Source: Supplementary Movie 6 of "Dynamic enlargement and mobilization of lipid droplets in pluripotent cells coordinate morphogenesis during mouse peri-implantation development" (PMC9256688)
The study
The authors grow mouse embryonic stem cells (ESCs) in Matrigel as 3D spheroids, a model of the epiblast around implantation, and ask what stored lipid does there. Lipid droplets are organelles that store neutral lipid. CIDEA is a protein of the droplet surface, known from adipocytes.

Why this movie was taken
To follow droplets live in a spheroid made from CIDEA-knockout ESCs; Supplementary Movies 4 and 5 show wild-type spheroids for comparison. The cells express LifeAct-RFP (red, labels F-actin). Neutral lipid in droplets was pulse-labelled with BODIPY 493/503 (green) for about 10 min and washed before imaging. Imaging was about 24 h after differentiation was induced. Single panel; each frame is a maximal projection of a confocal z-stack (1 µm steps), with stacks taken every 10 min. There are 30 frames and no printed clock; the total duration is not stated exactly. Scale bar 10 µm.

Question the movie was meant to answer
What happens over time to the labelled lipid droplets, in number, size and position, in a spheroid lacking CIDEA?

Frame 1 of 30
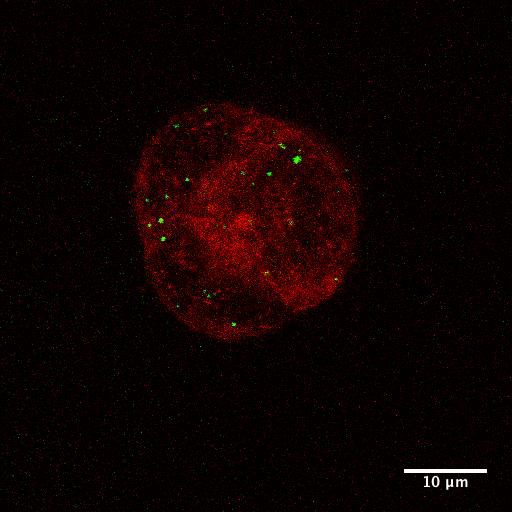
This spheroid is a small ball of mouse ESCs, about 27 µm across, leaving naive pluripotency in Matrigel. In such cultures, cells contacting matrix generally polarise, gather F-actin at apical surfaces facing the centre and later open a lumen there, much as the epiblast does. Each cell also keeps triglycerides and sterol esters in lipid droplets, which form at the ER and are consumed by lipolysis or lipophagy. In adipocytes, CIDEA gathers where droplets touch and lets lipid pass from the smaller to the larger, building few, large stores. Without CIDEA, this growth route should be weakened, although new synthesis, coalescence or related CIDE proteins could still enlarge droplets. The movie tests whether the labelled stores stay small and scattered, merge, move or disappear.

At the start, the cells hold roughly twenty discernible BODIPY-positive droplets, most well under 1 µm and one near 1 µm, so the store is sparse and dispersed. Many lie toward the outer, probably basal, side, including a loose group along one flank, with fewer near the centre. LifeAct is somewhat stronger centrally, which may reflect apical actin assembling, but no open lumen is evident; the projection flattens depth, so droplets that look adjacent may not touch.

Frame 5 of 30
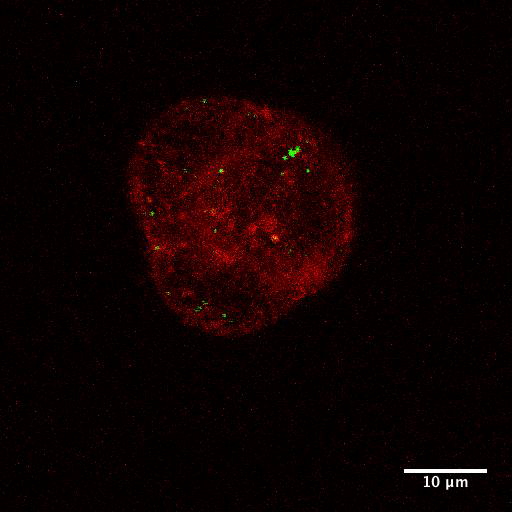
Over about 40 min, the knockout cells keep rearranging their droplets without clearly building larger ones. In the outer cytoplasm of one region, droplets repeatedly separate and regather: the near-1 µm droplet of the start is no longer distinct after 20 to 30 min, when only small, separate or fainter droplets lie there, and now several form a lobed cluster about 2 µm long. The lobes suggest droplets packed together rather than fused into one sphere, though projection could overlay them. Microtubule motors probably bring droplets together, a step that need not require CIDEA; without it, contact should less readily lead to lipid transfer.

The loose flank group has thinned from about five droplets to two. Relocation, lipolysis or lipophagy could explain this, but the total dips and partly recovers between stacks, so net consumption is not established. LifeAct at the centre has become patchier, with no open lumen, so any apical actin site still looks unsettled.

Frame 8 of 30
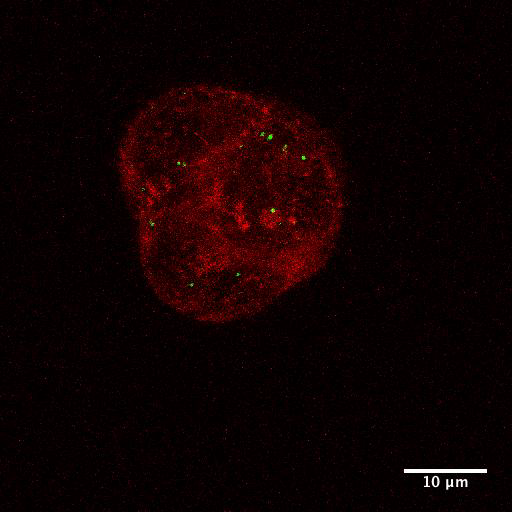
The knockout cells break up the cluster rather than consolidating it, which supports the earlier reading that these were packed, separate droplets. Within 10 min the roughly 2 µm cluster gives way to a short chain of small droplets. One spot near 1 µm then appears in the same outer cytoplasm, and by now there is a close pair with two others spaced along the periphery. That spot could be a brief regrouping. Contact therefore seems reversible, as expected if weak tethering and motor transport bring droplets together but little lipid passes between them, although stacks 10 min apart cannot follow individual droplets.

About a dozen droplets remain discernible, after a dip to around eight. Such a rebound argues against simple steady consumption; sub-micron droplets can also be missed between z-planes.

Near the centre, a rounded LifeAct patch 2–3 µm wide has persisted through this interval, so central actin is less unsettled than I suggested. Beside it, closer to the middle of the spheroid, the cells now also carry a compact, two-lobed LifeAct body about 2 µm long. Either may be an early apical site, but no lumen has opened.

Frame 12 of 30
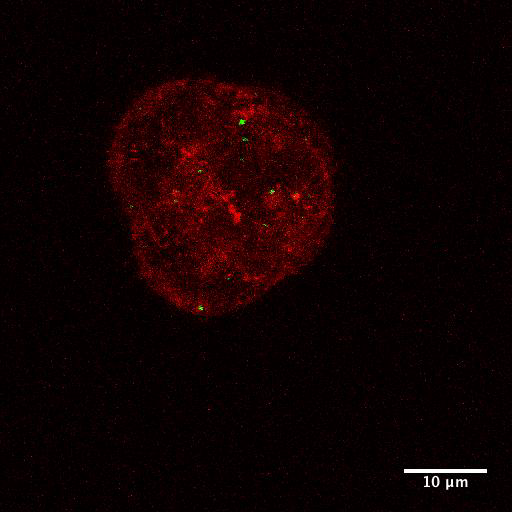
The knockout cells come close to losing their visible lipid store, then partly regain it. At 80–90 min only about six or seven droplets are discernible, and the summed bright BODIPY signal falls to roughly an eighth of its starting value while LifeAct keeps its brightness, so a gross focus change is unlikely. Eight droplets and about a third of the starting signal are back by now. Lipolysis or lipophagy could remove lipid this fast, but the return means permanent loss is not shown: new lipid may take up residual dye, or small droplets may have been missed between z-planes.

Gatherings remain brief. On the flank, droplets form a compact, elongated spot about 1 µm long, appear divided and fainter 10 min later, then are no longer distinct. Toward the opposite outer side, the chain fades to faint specks before two bright spots appear close together; now one remains near 0.8–0.9 µm, with smaller droplets spaced inward. Some fusion cannot be excluded.

The compact LifeAct body, out of view for two stacks, is again present in the same central place, about 2.5 µm long; a second patch now lines up with it to make a streak of 3–4 µm, perhaps along a cell–cell contact. It is a better apical candidate than the rounded patch, which persists but lies off-centre. No lumen is visible.

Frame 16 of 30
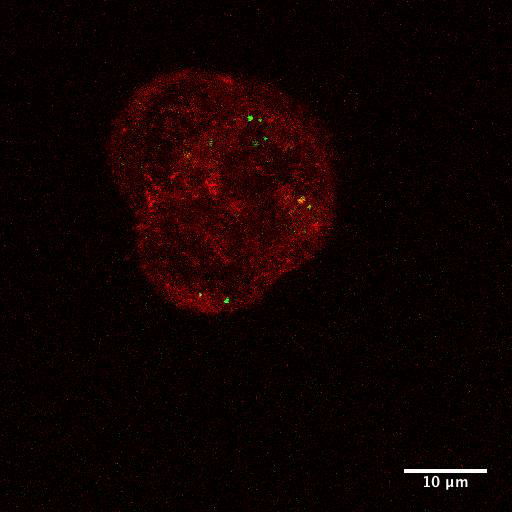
The knockout cells now keep one small store stable rather than enlarging it: in the outer cytoplasm a bright BODIPY spot of about 0.8–1 µm recurs in every stack over about 40 min, while smaller droplets beside it come and go. This corrects my earlier emphasis on purely brief gatherings. The neighbours sit close to it midway, then appear separate again, so any lipid passing into the bright droplet has not visibly enlarged it. That fits weak transfer without CIDEA, though identity between stacks is inferred. At the opposite pole, a spot dims and a brighter one returns nearby, with no net build-up.

The total stays near ten, which argues against rapid consumption. A granular BODIPY haze has also begun to form, from about 130–140 min, in two patches of cytoplasm: one near the inner side of a neighbouring cell, the other toward the flank opposite the initial loose group, where some signal overlaps LifeAct. Dye may be entering lysosomes or other membranes, or autofluorescence may be building up.

The central LifeAct body holds the same place and size, about 2.3 µm long, until it is missing from the latest stack only, when another patch lies about 4 µm away. Its stability is therefore undecided, and no lumen is visible.

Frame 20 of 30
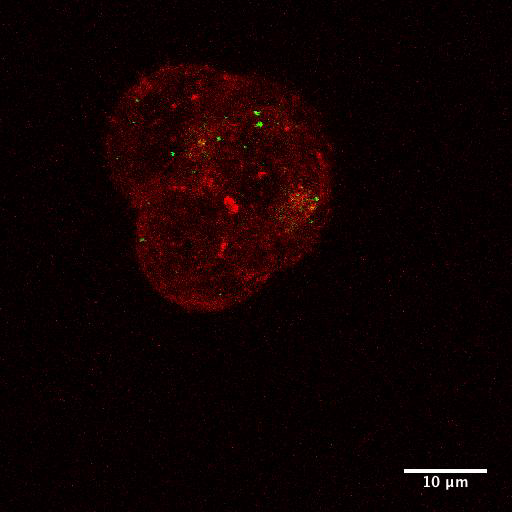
The cells hold a central actin site while their lipid store stays small and divided. Within 10 min of dropping from view, the LifeAct body reappears in the same place and at the same size, slightly over 2 µm long, and is seen in every stack since. It has therefore kept its position for about 90 min with a single gap, which revises my doubt that any candidate apical site was stable. The neighbouring cells are probably maintaining actin where they meet, as at an early apical site, but a dense contact or an endocytic aggregate could look similar, and no lumen is visible.

The knockout cells do not hold one constant droplet, as I inferred. The bright outer spot gives way to smaller ones, then an elongated spot about 1 µm long, and now two droplets of about 0.8–0.9 µm or less, clearly apart. On the flank opposite the initial loose group, several droplets gather around a signal shared with LifeAct, then mostly drop out of view, while the granular haze already there remains, perhaps membrane- or lysosome-rich cytoplasm. Ten or more droplets remain discernible, so regrouping still yields neither lasting growth nor clear net consumption.

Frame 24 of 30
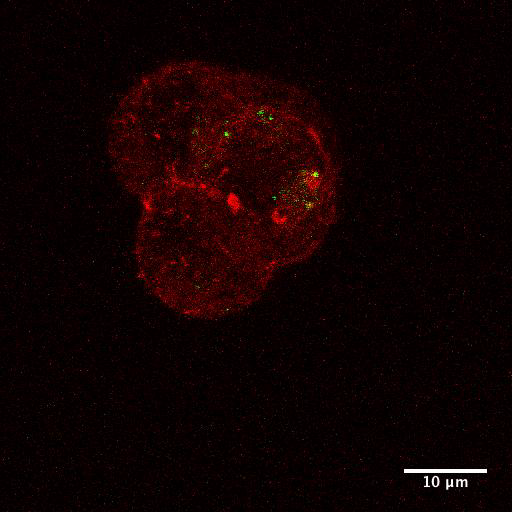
The knockout cells briefly show almost as much bright BODIPY signal as at the start, then lose most of this gain. At 200–210 min the summed signal of bright spots returns to about its initial level: the outer pair fades, returns as two bright droplets of about 0.8–1 µm, and droplets brighten within the granular haze on the flank. By 10 min later the sum has more than halved, and the outer droplets are small again. A rise this late argues against simple one-way consumption or bleaching, though part of it carries LifeAct signal too and may come from lysosomes or autofluorescence. The haze itself has grown to about three times the early background there, beside a dark, probably nuclear, region, suggesting perinuclear organelles. About seven distinct droplets are now discernible, and the rounded cell has almost none. No lasting store is built.

The cells also show more actin along their contacts. LifeAct traces a curved boundary about 8 µm long between the rounded cell and its neighbours, with the central patch at its inner end. The patch thins midway but recovers, so it has been present for over two hours except in one stack. Its place on this contact supports an early apical or junctional site over a free endocytic aggregate, though no lumen is visible. A LifeAct ring nearly 2 µm across appears near the flank in the latest stack only; it may be a macropinosome coated with actin.

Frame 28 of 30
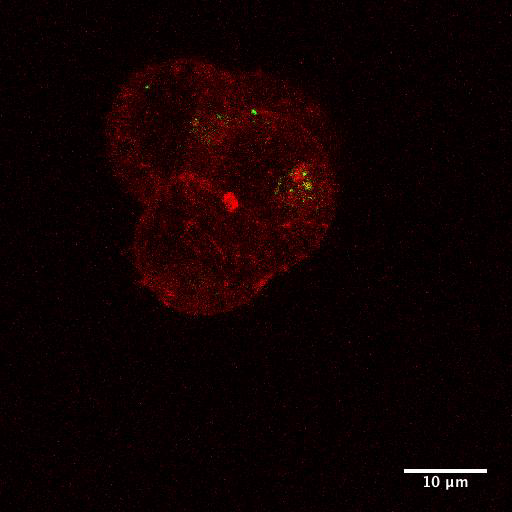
The knockout cells maintain a compact actin site where they meet, while their lipid store stays small and divided. The central LifeAct patch persists through every stack of this interval, with nearly three hours in one place apart from a single gap, and is still about 2.5 µm long. An early apical or junctional site remains the likeliest reading, but no lumen is visible. The curved contact leading to it has become fainter and more diffuse, so the added actin along contacts was not sustained. The LifeAct ring is gone within 10 min, compatible with a short-lived macropinosome.

On the haze-rich flank, two bright droplets sit beside a LifeAct-rich patch, then one dominates, and now several small, dim spots remain in the haze, which itself stays at its earlier level. The recurrent overlap probably reflects lysosomes or autofluorescence mixed with droplets. The rounded cell briefly shows droplets at its outer edge, then none. About six to eight distinct droplets remain outside the finest specks, so the lower count has levelled off: no rapid consumption, and no lasting growth without CIDEA.

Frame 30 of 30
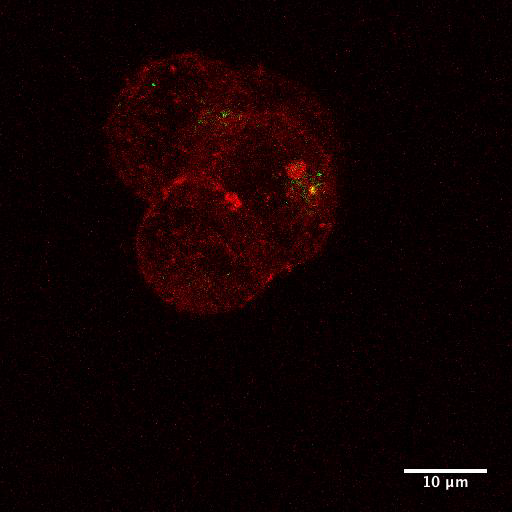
The knockout cells end with lipid still divided among small droplets. On the haze-rich flank, a BODIPY spot near 0.8–0.9 µm sits over the LifeAct patch, but 10 min later the patch is a compact body about 2.5 µm wide with almost no BODIPY, and small droplets lie beside it. The two signals can therefore separate, so autofluorescence of the patch does not explain the overlap, as I had suggested. The patch may be an actin-coated endosome or a lysosome retaining RFP. A smaller spot nearby still carries both signals. Elsewhere, a bright peripheral droplet lasts two stacks, then is lost from view, and the rounded cell shows two droplets only briefly.

The central LifeAct site persists, now for over three hours with one gap, and its curved contact sharpens again, so contact actin fluctuates rather than declining. No lumen is visible.

Over nearly five hours, discernible droplets fall from about twenty to five to seven, but not steadily: about half go within 20 min, the bright signal nearly disappears at 80–90 min, returns to its starting level at 200–210 min, then falls again. Repeated regrouping brings no lasting enlargement. Impaired CIDEA-dependent transfer fits; consumption, uneven sampling of small droplets or dye loss could explain the falls.

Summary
ESCs store neutral lipid in droplets that they can gather, enlarge or consume. In adipocytes, CIDEA docks droplets together and lets lipid pass from a donor to an acceptor droplet (PMC4755750), so these knockout cells test growth with that route removed. At 0 min about twenty BODIPY-positive droplets, nearly all sub-micron, lay scattered and often peripheral. By 40 min several had formed a lobed cluster about 2 µm long, which had gone 10 min later. At 80–90 min the bright BODIPY signal fell to about an eighth of its starting value, with six or seven droplets in view. It partly returned; a spot of about 0.8–1 µm recurred from 110 to 150 min without visibly growing. Granular BODIPY haze appeared in two cytoplasmic regions from about 130–140 min. Bright signal regained its starting level at 200–210 min, then fell again, leaving five to seven droplets at 290 min.

Meanwhile, a compact LifeAct body appeared near the spheroid's centre at 70 min and from 100 min kept one place to the end, missing from a single stack at 150 min. It may be an early apical or junctional site, but no lumen was visible.

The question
Without CIDEA, discernible droplets become fewer, stay mostly at or below about 1 µm, and regroup without building a lasting larger store (frames 1, 5, 10, 16, 22 and 30). The authors' legend describes disappearance within about 2 h; the movie shows near-loss at 80–90 min, but droplets return, so loss is neither complete nor one-way. Positions change erratically: only about a third of the larger spots have a counterpart within about 1 µm in the next stack. They begin scattered and often peripheral; later most lie in two regions of the cells next to the rounded cell, partly within haze.

The wild-type movies differ. In Supplementary Movie 4 droplets are larger and brighter, about three quarters have a nearby counterpart 10 min later, and those that remain lie closer to the central contacts. In Supplementary Movie 5 a central cluster lasts for about eight hours. Unstable, small droplets therefore fit loss of CIDEA-dependent docking and transfer. Yet wild-type Movie 4 also falls from about twenty to ten droplets, with a smooth loss of signal to below half, so a lower count alone is not specific to the knockout and may include bleaching or dye loss. Droplets cannot be followed individually at 10 min intervals, brief fusion could be missed, and one knockout spheroid cannot settle the cause.

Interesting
First, BODIPY spreads from discrete spots into granular haze, reaching about three times the early background on the flank beside a LifeAct-rich body (frames 15, 24 and 30), while the level over the spheroid as a whole does not rise. The wild-type movies show no comparable rise. Droplet lipid may be entering lysosomes, or dye may be moving into other membranes; autofluorescence from light damage is also possible. Confidence is high for the change and low for the cause. LAMP1 and PLIN2 reporters, an unlabelled control, and lysosomal or ATGL inhibition would separate these.

Second, the compact LifeAct body holds its place for over three hours with a single gap, latterly at the inner end of a curved contact, without a visible lumen. In wild-type ESCs in Matrigel, apical markers gather with F-actin at about 24 h and a lumen opens at 36–48 h (PMC3991392), so its absence here is not by itself a defect. Confidence is high for persistence and low for identity. Staining for PAR6, ZO-1 and podocalyxin, with imaging to 48 h beside wild type, would test this.

Third, the nearly smooth ball becomes lobed, with clefts between cells (frames 1, 16 and 30). Cortical tension may rise or adhesion weaken; rounding before mitosis or light stress could look similar. Wild-type Movie 4 also becomes more lobed, so this need not depend on CIDEA. Confidence is high for the shape change and low for the cause. E-cadherin, myosin and chromatin reporters, with a low-light control, would help.

